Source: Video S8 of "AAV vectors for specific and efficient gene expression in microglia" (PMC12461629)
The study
The authors build adeno-associated virus (AAV) vectors intended to express genes in mouse microglia, using the mouse Iba1 promoter and microRNA target sequences, and test whether they can be used for live imaging.

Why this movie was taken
It is part of a test of GFP imaging of microglial shape. AAV was injected into the motor cortex of C57BL/6J mice, and acute coronal slices (250–300 µm) were cut 3–4 weeks later and kept at room temperature in artificial cerebrospinal fluid. The single grey channel is GFP, reporting cell shape, not calcium. The frame shows a putative single microglial cell; the bright part and thinner branches belong to GFP-filled structures. Each frame is a maximum intensity projection of a spinning-disk confocal z stack covering the cell (40–73 µm deep). Stacks were taken every 6–9 s (about 6 s from the stated playback speed). ATP (100 µM) is bath-applied during the recording; the frame at which it starts is not known here. Drift was corrected. Scale bar 10 µm.

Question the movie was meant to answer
Do the shape and movement of the cell body and processes change over the recording with ATP application, and if so how and when?

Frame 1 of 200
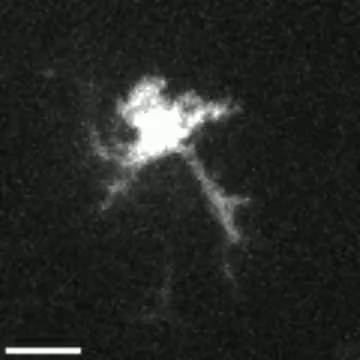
This putative microglial cell, an immune cell of the mouse motor cortex, has made enough GFP from its AAV genome to fill its cytoplasm, so GFP traces its outline but not its calcium or signalling. Microglia in intact brain keep a nearly stationary soma while actin-driven processes extend and retract, sampling synapses and vessels. ATP leaking from damaged cells is known to act on P2Y12, a Gi-coupled receptor that directs processes toward its source, while P2X channels and adenosine formed from ATP can also alter shape. Bath ATP supplies no single point source, so the test is whether the arbor extends, retracts or ruffles, rather than homes in one direction.

At the start the cell is polarised and only sparsely branched. Broad, lobed, probably lamellar protrusions crowd one side of the soma, whereas a process of roughly 14 µm with a short side branch leaves the opposite side, alongside shorter, fainter ones. Faint distal fragments may be continuations of thin processes too poor in GFP to see throughout. The thick lobes suggest a partly reactive cell, plausibly from slicing or the earlier injection, but one frame cannot show motility or whether ATP has arrived. The soma is saturated, hiding internal detail.

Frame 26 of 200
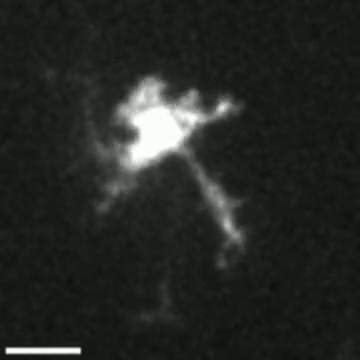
The cell remodels its edges and process tips while its soma stays in place, over roughly 2.5–4 min. Local actin assembly and disassembly probably drive this, without whole-cell migration. The long process reorganises its end first: a small forked or looped tip forms within the first minute, reaching about 3 µm past the earlier bright end, then persists and changes shape. The thin distal fragment once in line with it is no longer distinct, so it may have been drawn into this tip, making simple outgrowth uncertain. Meanwhile its side branch shortens.

The broad lobe beside the soma ruffles, then narrows by the end into a stalk with a bright knob, probably as its lamella withdraws or folds. A small GFP-poor spot near its base appears early and later vanishes; it could be a macropinosome or merely a gap between folds.

Extension and retraction coexist, with no arbor-wide response. This fits ongoing surveillance, but cannot establish whether ATP has arrived.

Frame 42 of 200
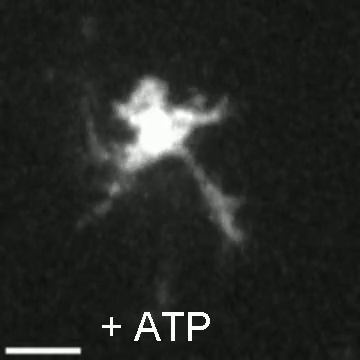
The microglial cell is still reshaping individual protrusions around a stationary soma. The "+ ATP" label first appears at frame 40 (about 3.9-5.9 min), so nearly all the motility so far is baseline, settling the earlier doubt. ATP must also diffuse into the slice, so these first labelled frames are too early to show a clear response.

The long process loses its forked tip: the loop thins stepwise and is nearly gone by frame 39, before the label, leaving a blunt end about 2-3 µm shorter. That extension was therefore a transient probe, probably built and dismantled by local actin turnover. Its side branch broadens into a small web. Across the soma, the knobbed stalk becomes a smooth, upturned hook, while GFP-poor gaps open and close in the lobes, as expected of folding ruffles or possibly macropinocytic cups.

The saturated soma area only fluctuates through frame 41 and dips in frame 42 alone, too briefly to interpret. The long process's shaft keeps its brightness, so bleaching or a focus change is not needed to explain the baseline behaviour.

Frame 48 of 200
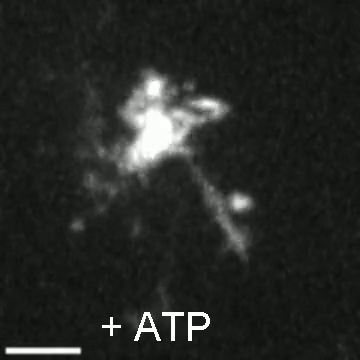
The microglial cell now shows its first coordinated change, probably its response to ATP. Starting about 20-35 s after the label appeared, well-separated protrusions gather cytoplasm into compact swellings while the soma stays put. The long process's side web becomes lobed by frame 44 and then rounds into a bulb about 3 µm wide, holding roughly three times the GFP found there before. Swellings appear along and at the tip of the opposite, thinner process, and a small bead forms below the soma. A dense spot forms in the lobe above the soma, and the hook beside it broadens and folds into a bright-rimmed loop.

Baseline remodelling was piecemeal and slower; its pace now rises more than 1.5-fold, and the near-synchrony suggests a signal reaching the whole arbor. Bulbous tips and Rac-driven ruffling are known microglial responses to ATP, the latter through P2Y12; that receptor's role here is a guess. The long process's shaft dims and the soma's saturated area drops by roughly a third at frames 46-48, consistent with cytoplasm moving into the periphery, though focus could contribute. The main tip advances 1.5-2 µm, so the arbor is not simply retracting. Osmotic swelling or a disturbance from the solution change remains possible.

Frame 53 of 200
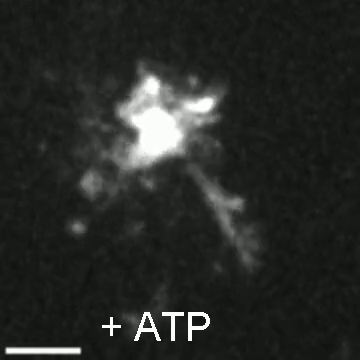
The microglial cell keeps responding by reshaping its protrusions rather than holding the swellings it just made, now spreading thin lamellae at several sites within about 30–45 s. The side-branch bulb dims and shrinks from frame 50 until only a short, visibly attached stub remains, while the shaft beside it brightens slightly, so its cytoplasm probably drained back. The long process's tip advances another 1–2 µm and opens into a faint fan, and a dim, web-like sheet appears beside the soma near that process's base.

On the opposite side, a rounded swelling about 3 µm wide emerges on a thin process. The loop above the soma splits into two arms, then cytoplasm concentrates in the upper one as the lower fades, probably a ruffle folding over.

These divergent local fates argue against simple osmotic swelling and favour actin-driven ruffling, plausibly purinergic. The saturated soma area also widens, which bleaching alone cannot explain; cytoplasm may be flowing inward, or focus may contribute.

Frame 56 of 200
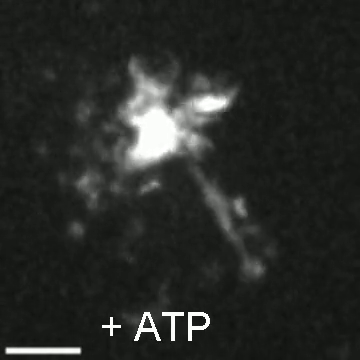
The microglial cell keeps cycling its protrusions between compact and spread forms, each site now switching within about 20-25 s, which fits rapid actin ruffling during ATP exposure. The dense spot in the lobe above the soma disperses over two frames, and the lobe opens into two thin horns around a GFP-poor gap about 5 µm wide. This could be a macropinocytic cup, but no closure or vesicle is visible, so two diverging ruffles are equally possible.

The long process keeps growing while its end compacts: the fan gathers into a terminal bulb about 2.5 µm wide, leaving faint arcs behind, and the tip gains about 1.5 µm. It now reaches about 5 µm farther than just after the label appeared, an extension of roughly 2.5-4 µm per minute. The upper arm also lengthens outward by 1-2 µm. Elsewhere, the dim sheet beside the soma condenses into a brighter wedge, a dim bead below the soma sharpens into a short blade, and the swelling on the opposite thin process breaks into irregular lobes.

The side-branch stub now looks detached, but its neck was visible moments earlier and is probably just too thin to resolve. The soma's saturated area stays near its baseline size, so its brief earlier reduction has passed.

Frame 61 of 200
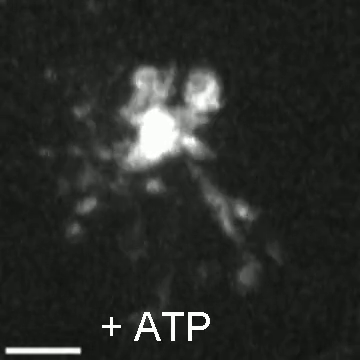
The microglial cell now curls its spread edges into rounded, ring-like heads at two neighbouring sites within about 30–45 s. The upper arm stays a dense rod until frame 58, then shortens and turns up into a head about 5 µm wide around a GFP-poor centre. Meanwhile, one of the two horns rounds into a smaller cap with a dim middle. Actin-driven ruffles folding back on themselves probably make these shapes. Macropinocytic cups are a stronger candidate than before, since ATP is known to promote fluid uptake by microglia, but a projection cannot distinguish a closed vesicle from a curled sheet.

The wedge beside the soma condenses into a bright knob, then extends a short spike. Lobes on the opposite thin process gather into a compact bead farther from the soma. The side-branch stub spreads outward and visibly rejoins its shaft, confirming its neck had persisted. The long process's terminal bulb dims behind an almost invisible neck, through thinning or focus; severing is not shown.

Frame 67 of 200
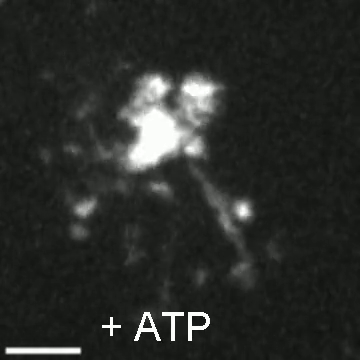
The microglial cell swings back toward compaction, with several protrusions gathering cytoplasm into dense knobs within about 35-55 s. The neighbouring horns merge into one lobe by frame 63, then a dense spot forms on its inner side. The ring-like head beside it elongates and its GFP-poor centre breaks up; its far end brightens from frame 63, then flattens into a cap about 4 µm wide with a short spike. No persistent round vacuole is left behind, which favours ruffles folding over cup closure, though bright overlying cytoplasm could hide one.

The knob beside the soma loses its spike, fragments, then rounds up again, while the side-branch stub becomes a bright bulb about 2.5 µm wide. This recalls the first gathering after ATP, probably through repeated ruffle collapse under continued purinergic drive. The long process stops extending and draws back by 1-1.5 µm, but it does not simply withdraw: it stays several micrometres longer than before ATP, and its shaft again reaches the terminal swelling, arguing against severing.

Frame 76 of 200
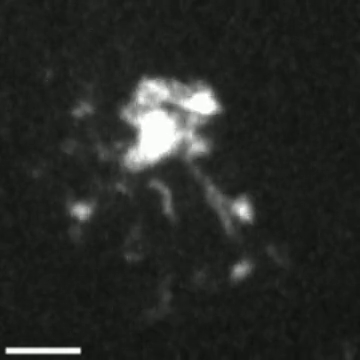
The microglial cell keeps extending and folding protrusions through the last labelled stretch of ATP exposure, still without moving its soma. The head of the upper arm pushes outward by 1–2 µm and splits into two lobes by frame 71. By frame 73 it has collapsed into a dense mass, while a dim sheet bridges the gap to the neighbouring lobe. The GFP-poor opening beneath narrows from about 2 µm to a slit, probably because actin-rich lamellae arch and fold back; projection cannot show whether they touch or engulf fluid.

Below the soma, a short process roughly doubles to about 6 µm, mostly after frame 70, so growth continues while other sites compact. The long process's tip and the opposite process's main swelling condense into beads, whereas the knob beside the soma loosens.

The "+ ATP" label disappears between frames 75 and 76, perhaps marking washout. These changes precede it, and residual ATP would take time to leave the slice, so no effect of removal can yet be judged.

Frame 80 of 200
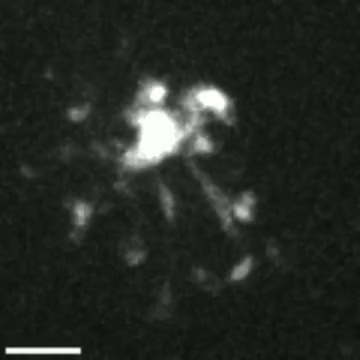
The microglial cell separates two lamellar protrusions it had just joined in projection, and continues ruffling at undiminished pace in the first 25-35 s after the label disappears. The dim bridge between the lobe above the soma and the upper arm's head thins from frame 77 and is gone by frame 80. The slit beneath therefore opens outward, weakening the idea that these sheets were sealing around fluid; overlapping or briefly touching ruffles fit better.

Each partner then condenses: the lobe gathers into a knob about 2 µm wide, while the head shifts outward by 1-2 µm and curls into a cap on a now distinct stalk. Beside the soma, the loosened knob flattens into a triangular sheet by frame 79 and is compact again one frame later, a speed suited to lamella folding.

Elsewhere the side-branch bulb dims and becomes lobed, and the opposite bead elongates. Such persistence could reflect residual ATP or continuing downstream signalling, so recovery is not yet evident.

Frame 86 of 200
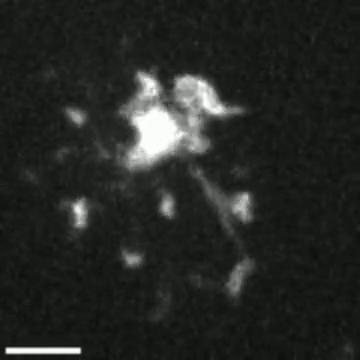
The microglial cell now runs opposite movements within one protrusion, as the upper arm's head throws out a spike at one end and curls up at the other. The compact cap opens into an arc by frame 84, then sends out a spike that reaches about 3 µm within two or three frames, probably on bundled actin. Its other end rolls into a ring about 3.5 µm wide. The ring's centre keeps some GFP, suiting a thin curled sheet or cup seen face-on; a vacuole beneath cytoplasm remains possible, and one or two frames cannot show internalisation.

The neighbouring knob disperses into a broad lobe, then narrows to a pointed tip. The long process's terminal bead lengthens distally by 2–3 µm, mostly after frame 83, while the short process below the soma draws its cytoplasm into a distal bead, its neck fading from view.

Roughly 60–90 s after the label vanished, ruffling has not slowed, so a return to baseline behaviour is still not visible.

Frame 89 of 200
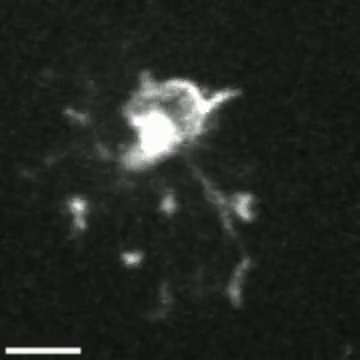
The microglial cell unrolls the curled head of its upper arm and sweeps it back over the soma, rejoining the neighbouring lobe in projection within about 20-25 s. The ring loses its outline by frame 88. One frame later its bright rim is a continuous arch reaching the lobe, whose dense tip has thinned to a short stub, while the stalk has spread into a dim sheet. The space beneath, about 4-5 µm wide, still contains some GFP, as expected of a thin lamella with a thickened, probably actin-rich edge. The ring was therefore more likely a curled sheet than a vacuole. The same pair bridged and parted before, so this contact may not last, and fluid uptake remains unshown.

The spike swings by roughly 2 µm with its tip hardly farther out, suggesting that its moving base carries it. The long process's terminal swelling stretches distally by 1-2 µm. Ruffling and outgrowth thus still continue without an obvious slowdown after the label's disappearance.

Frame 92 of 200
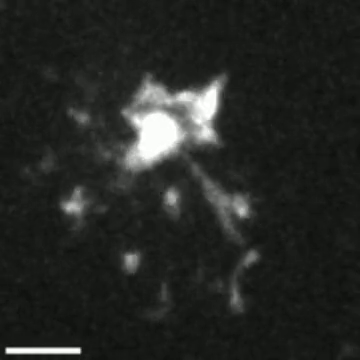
The microglial cell folds its newly swept lamella down toward the soma and gathers the cytoplasm into a dense wedge, all within about 20 s. The arch flattens by frame 90, thins to a straight rim by frame 91, then sags into a notch, narrowing the space beneath from about 4 to 2 µm. Meanwhile the spike thickens from its base as it swings more steeply outward, its tip reaching no farther. Its bundled actin is probably being absorbed into a collapsing ruffle. Lamellar spreading continues alongside: a triangular sheet fans out below the wedge by frame 91, then condenses at its outer corner. The bridge to the neighbouring lobe still holds, but no sealed vesicle is evident.

On the long process, the side-branch bulb shrinks and dims while the adjoining shaft widens and brightens, repeating the apparent drainage seen soon after ATP. The terminal swelling thins into two beads with little further advance, suggesting redistribution rather than growth. Ruffling still shows no sign of settling.

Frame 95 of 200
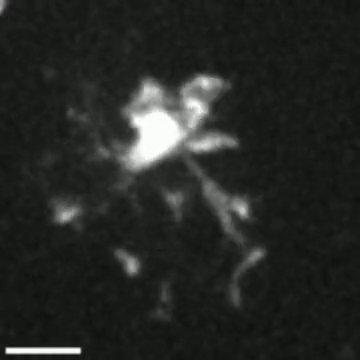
The microglial cell splits its collapsed wedge into two independent protrusions and opens the outer one into a fresh lamella, within about 20-25 s. The bridge to the neighbouring lobe thins by frame 93 and is gone by frame 94, so this contact was again transient, favouring overlapping ruffles over sealing around fluid. Cytoplasm stays dense at the arm's base, while beyond it the spike broadens into a curled sheet about 5 µm wide with a dim centre. My earlier reading that the spike was being absorbed now looks incomplete: its region re-spread, probably through renewed branched-actin growth. The triangular sheet below does the reverse, narrowing into a leaf-like finger whose tip advances 2-3 µm.

Farther out, the bead below the soma disperses into a dim fork, and the long process's two distal beads even out into a slender thread without net advance, suggesting local redistribution. Two to three minutes after the label vanished, ruffling remains brisk.

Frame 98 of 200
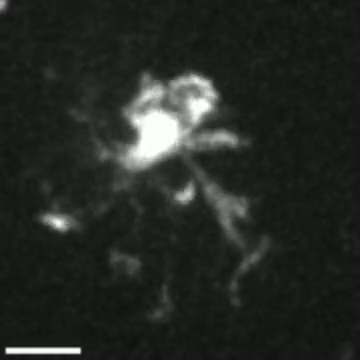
The microglial cell swings its upper arm's lamella back over the soma and curls it into a ring within about 20-25 s, much as it did shortly before. In a single frame the open sheet becomes an arch reaching toward the neighbouring lobe. By frame 98 the free edge has curled inward as a ring about 6 µm wide, and a narrow gap parts it from the lobe. The dim centre shrinks but still contains GFP, so a curled, probably actin-rich ruffle fits again; a closing macropinocytic cup is possible, but no sealed vesicle is resolved.

Elsewhere local fates still diverge. The finger beside the soma bends, extends a faint tip 1-1.5 µm, then thickens distally. The fork below the soma loses a prong and condenses into a crescent, while the opposite process's swelling flattens into a dense spindle and shifts outward 1-2 µm. The side-branch bulb and another bead instead spread and dim. Such repeated cycling more than two minutes after the label vanished suggests that the machinery driving the ruffles is still active.

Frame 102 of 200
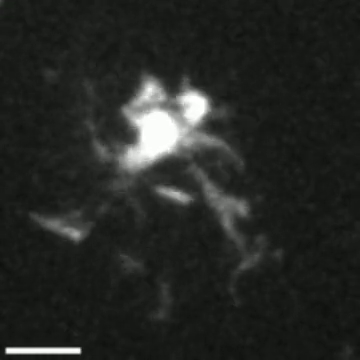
The microglial cell collapses the ring on its upper arm into a compact knob within about 25-35 s, while flattening other protrusions into thin blades. The ring's outline is lost by frame 99, leaving a fan-shaped sheet that shrinks stepwise into a knob about 4 µm wide with a faint spike. No round vacuole remains visible, so a folding ruffle again fits better than fluid uptake, although the bright knob could hide one.

The finger beside the soma bends and lengthens by 2-3 µm by frame 99, then from frame 101 dims into a faint arc edging a dim sheet. The opposite spindle likewise stretches to about 7-8 µm before a sheet opens along it. These "fingers" may therefore be lamellae seen edge-on or their actin-thickened rims, so their brightness need not reflect cytoplasm moving along a tube. The crescent below the soma redistributes into a 5 µm blade lying crosswise.

With the soma still anchored, local remodelling remains vigorous about 2.5-4 min after the label vanished.

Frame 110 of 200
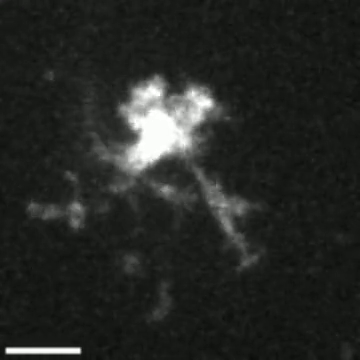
The microglial cell now begins to settle: some of its protrusions retract, and new probes are short-lived, within about 50-70 s. On the long process, the slender distal thread shortens and is gone by frame 107, leaving a blunt, T-shaped foot about 4-5 µm short of the former tip. Some of the outgrowth after ATP was therefore transient, although a thread this thin could drop below detection. The lamella beside the soma thickens into a lobe by frame 105, then withdraws to a stub as the adjoining soma flank brightens, so its cytoplasm probably returned inward.

The opposite process does the reverse: its sheet breaks up, and by frame 107 a beaded, filopodium-like branch reaches 7-8 µm. Two frames later it is gone, and a neighbouring branch has thickened, then shortened into two swellings. The upper arm's knob reopens around a dim centre that refills with GFP, again favouring a ruffle over a lasting vacuole.

Roughly 3-5 min after the label vanished, this is the first sign of recovery. The cell occupies less territory outside its original outline, about 45 instead of more than 60 µm², and remodels more slowly than during its peak, although still a little faster than before ATP. Waning purinergic drive is the likely reason, but ATP's clearance was not measured.

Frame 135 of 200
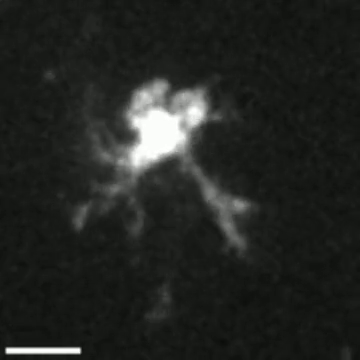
The microglial cell now draws in several far-reaching protrusions while its anchored soma keeps ruffling, so its outline becomes more compact over roughly 2.5-4 min. The long process keeps its T-shaped foot through frame 118, then loses it by frame 127 and ends 2-3 µm shorter, close to its pre-ATP length, though its side branch persists. On the opposite side, the outer of the two swellings merges into its neighbour by frame 114. The merged mass stretches, re-compacts by frame 127, then thins to a spindle on a now visible stalk.

Retraction is not uniform. Below the soma, the blade bends into a hook with a faint downward extension by frame 118, then disappears by frame 135, while a neighbouring thin process grows and ends in a loop.

The upper lobes round up around shifting dim centres, and a knob beside the soma comes and goes. Remodelling nevertheless slows to its pre-ATP pace by about frames 120-125, some 4.5-7.5 min after the label vanished, and territory outside the original outline shrinks from about 45 to 15 µm². Withdrawal and slowing together fit waning purinergic drive better than chance turnover; softer image detail limits claims about fine tips only.

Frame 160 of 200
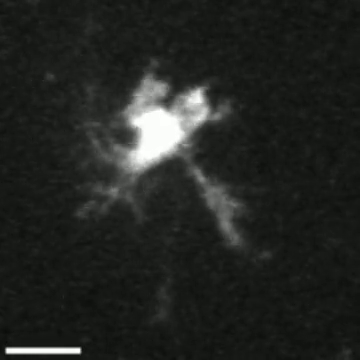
The microglial cell probes outward from its lobed side at its pre-ATP pace while its long process holds its length, so the earlier withdrawal has largely run its course. The lobe above the soma stays hooked through frame 147, then by frame 149 extends a tapered tip 2-3 µm outward that is shortening by frame 160, probably through local actin assembly and loss. Beside it, the upper arm's head briefly forms a ring around a dim centre at about frame 139, then redistributes its cytoplasm, while a small side protrusion on it alternates between sheet and spike, as a thin ruffle would.

Distally, the opposite spindle dims and breaks up from about frame 152, and the loop below the soma becomes a plain taper. The long process's side branch survives until frame 156, then blurs into a broader shaft; a faint speck beyond its tip is too isolated to call regrowth.

About 8.5-12.5 min after the label vanished, the remaining probes look like this cell's ordinary turnover: little of the territory gained after ATP is still occupied, which supports recovery from the stimulated state.

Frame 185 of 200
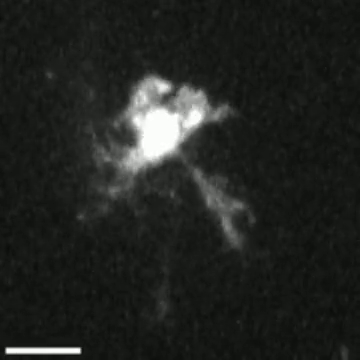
The microglial cell keeps folding its soma-side lobes and redistributing their cytoplasm, while its soma and the long process's reach stay nearly fixed. The upper arm's head opens into a ring around a dim centre by frames 168-173. Its cytoplasm then gathers along the lower rim by frame 177 and ends as a dense knot near the arm's base, with a fainter lobe left beyond. No lasting vacuole appears, again favouring a folding ruffle over fluid uptake. The neighbouring lobe keeps extending a spike through frame 181, then loses it and curls into a hook.

On the long process, the speck beyond the tip appears joined as a bent foot at frame 173, so it probably was an attached probe; it fades by frame 177. The side branch, blurred into the shaft, re-emerges as a curved fork about 3 µm long. Below the soma, the plain taper disappears.

Some 11-16 min after the label vanished, ruffling goes on at about its pre-ATP pace, without overall outgrowth or retreat, and only a few square micrometres outside the original outline remain occupied. This is most simply the cell's own active baseline rather than continued ATP signalling.

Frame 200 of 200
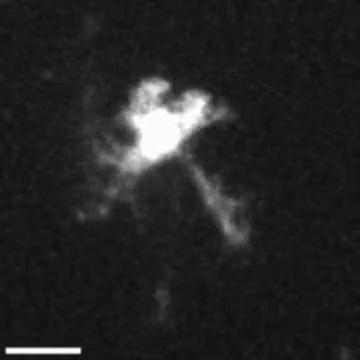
The microglial cell ends the recording ruffling at about its pre-ATP pace around an anchored soma. The lobe above the soma arches over to meet the upper arm's head at frame 187, enclosing a dim space, but parts from it by frame 190. This repeated bridging without a resolved vesicle again favours overlapping ruffles over fluid uptake. The head's outer end condenses into a bright knob at frames 189-191, then loosens into curls and sheets, and its cytoplasm finally thickens along the arm toward the soma.

On the long process, the side branch's curved fork reaches the main tip, outlining a loop about 3 µm wide from frame 187 to 197. It may be a thin lamella with a thicker, probably actin-rich rim. By the end it condenses into a broader foot, without net outgrowth.

Some 12-19 min after the label vanished, both layout and pace are close to those before ATP. Overall, ATP was followed by near-synchronous swellings, faster ruffling and several micrometres of process extension, all of which reversed without migration. One already active cell cannot establish which receptor, or how much of this, ATP caused.

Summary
This putative microglial cell keeps its soma anchored while its processes and lamellae continually reshape, probably through actin turnover. GFP filling its cytoplasm reveals outline, not signalling. Before ATP (frames 1–39, up to about 4–6 min), protrusions extended, folded and withdrew independently. The label is present from frame 40 to 75. From frames 43–48 (about 4.2–7 min), separated protrusions swelled almost together and remodelling sped up to about 1.5–2.5 times its baseline pace. The long process's tip advanced about 5 µm between frames 42 and 56, roughly 2.5–4 µm per minute. Swellings, sheets and blades then filled up to about 80 µm² outside the original outline, with the peak at frames 83–100 (8–15 min), after the label had gone; the long process's visible tip then reached about 7–9 µm beyond its starting end. Recovery began around frames 100–110. By frames 120–125 (12–19 min) the pace was back to baseline, and by frame 135 (13–20 min) most of the new territory and length was lost. By frame 200 (20–30 min), the cell's overall layout closely resembled frame 1, with ordinary soma-side ruffling continuing. ATP receptors such as P2Y12 are plausible drivers, but none was tested.

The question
Largely answered for shape and timing. The processes and lamellae clearly change: near-synchronous swelling and process extension follow the label within a few frames (43–56), fast ruffling and peripheral spreading follow (53–100), and far-reaching protrusions then withdraw (102–135), leaving a layout and pace like the start (compare frames 1, 86, 102 and 200). The soma does not travel; saturation hides subtler changes in its shape. Two other ATP recordings from the same study repeat the sequence: scattered swellings appear some 10–20 frames after the label, peak late in or just after the labelled period, and recede. This repetition supports an ATP effect. Causation is still not closed: no vehicle-only recording was found, so a solution-change disturbance could contribute, and neither ATP's arrival nor its clearance was measured. In two further recordings without an ATP label, lamellae also fold vigorously, so ruffling shapes alone are not a signature of ATP. In other work on hippocampal slices, P2Y12 is needed for directed process movement but not for baseline surveillance (PMC5783715).

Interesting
1. The cell regains its layout: lobes, long process and side branch occupy nearly the same places in frames 1 and 200. A stable, perhaps microtubule-based scaffold may guide labile actin tips. The resemblance is clear; the mechanism is a guess. Test with tubulin imaging, and low-dose nocodazole versus Arp2/3 inhibition.

2. GFP-rich swellings appear about 10–22 µm from the soma with necks too thin to see (frame 86). The long process's swelling lies near a faint fragment already present in frame 1, so some "outgrowth" may be filling of existing branches. I am moderately confident. Test with membrane-tethered and cytosolic reporters together, plus photobleaching to check continuity.

3. Curled lamellae repeatedly make rings and bridges (frames 86–102, 187–190) without a resolved vesicle. Folding ruffles fit best, but brief fluid uptake is possible; ATP promotes it in microglia in other work. My confidence is low on uptake. Test with fluorescent dextran, faster unprojected stacks, and P2Y4 or macropinocytosis inhibition.

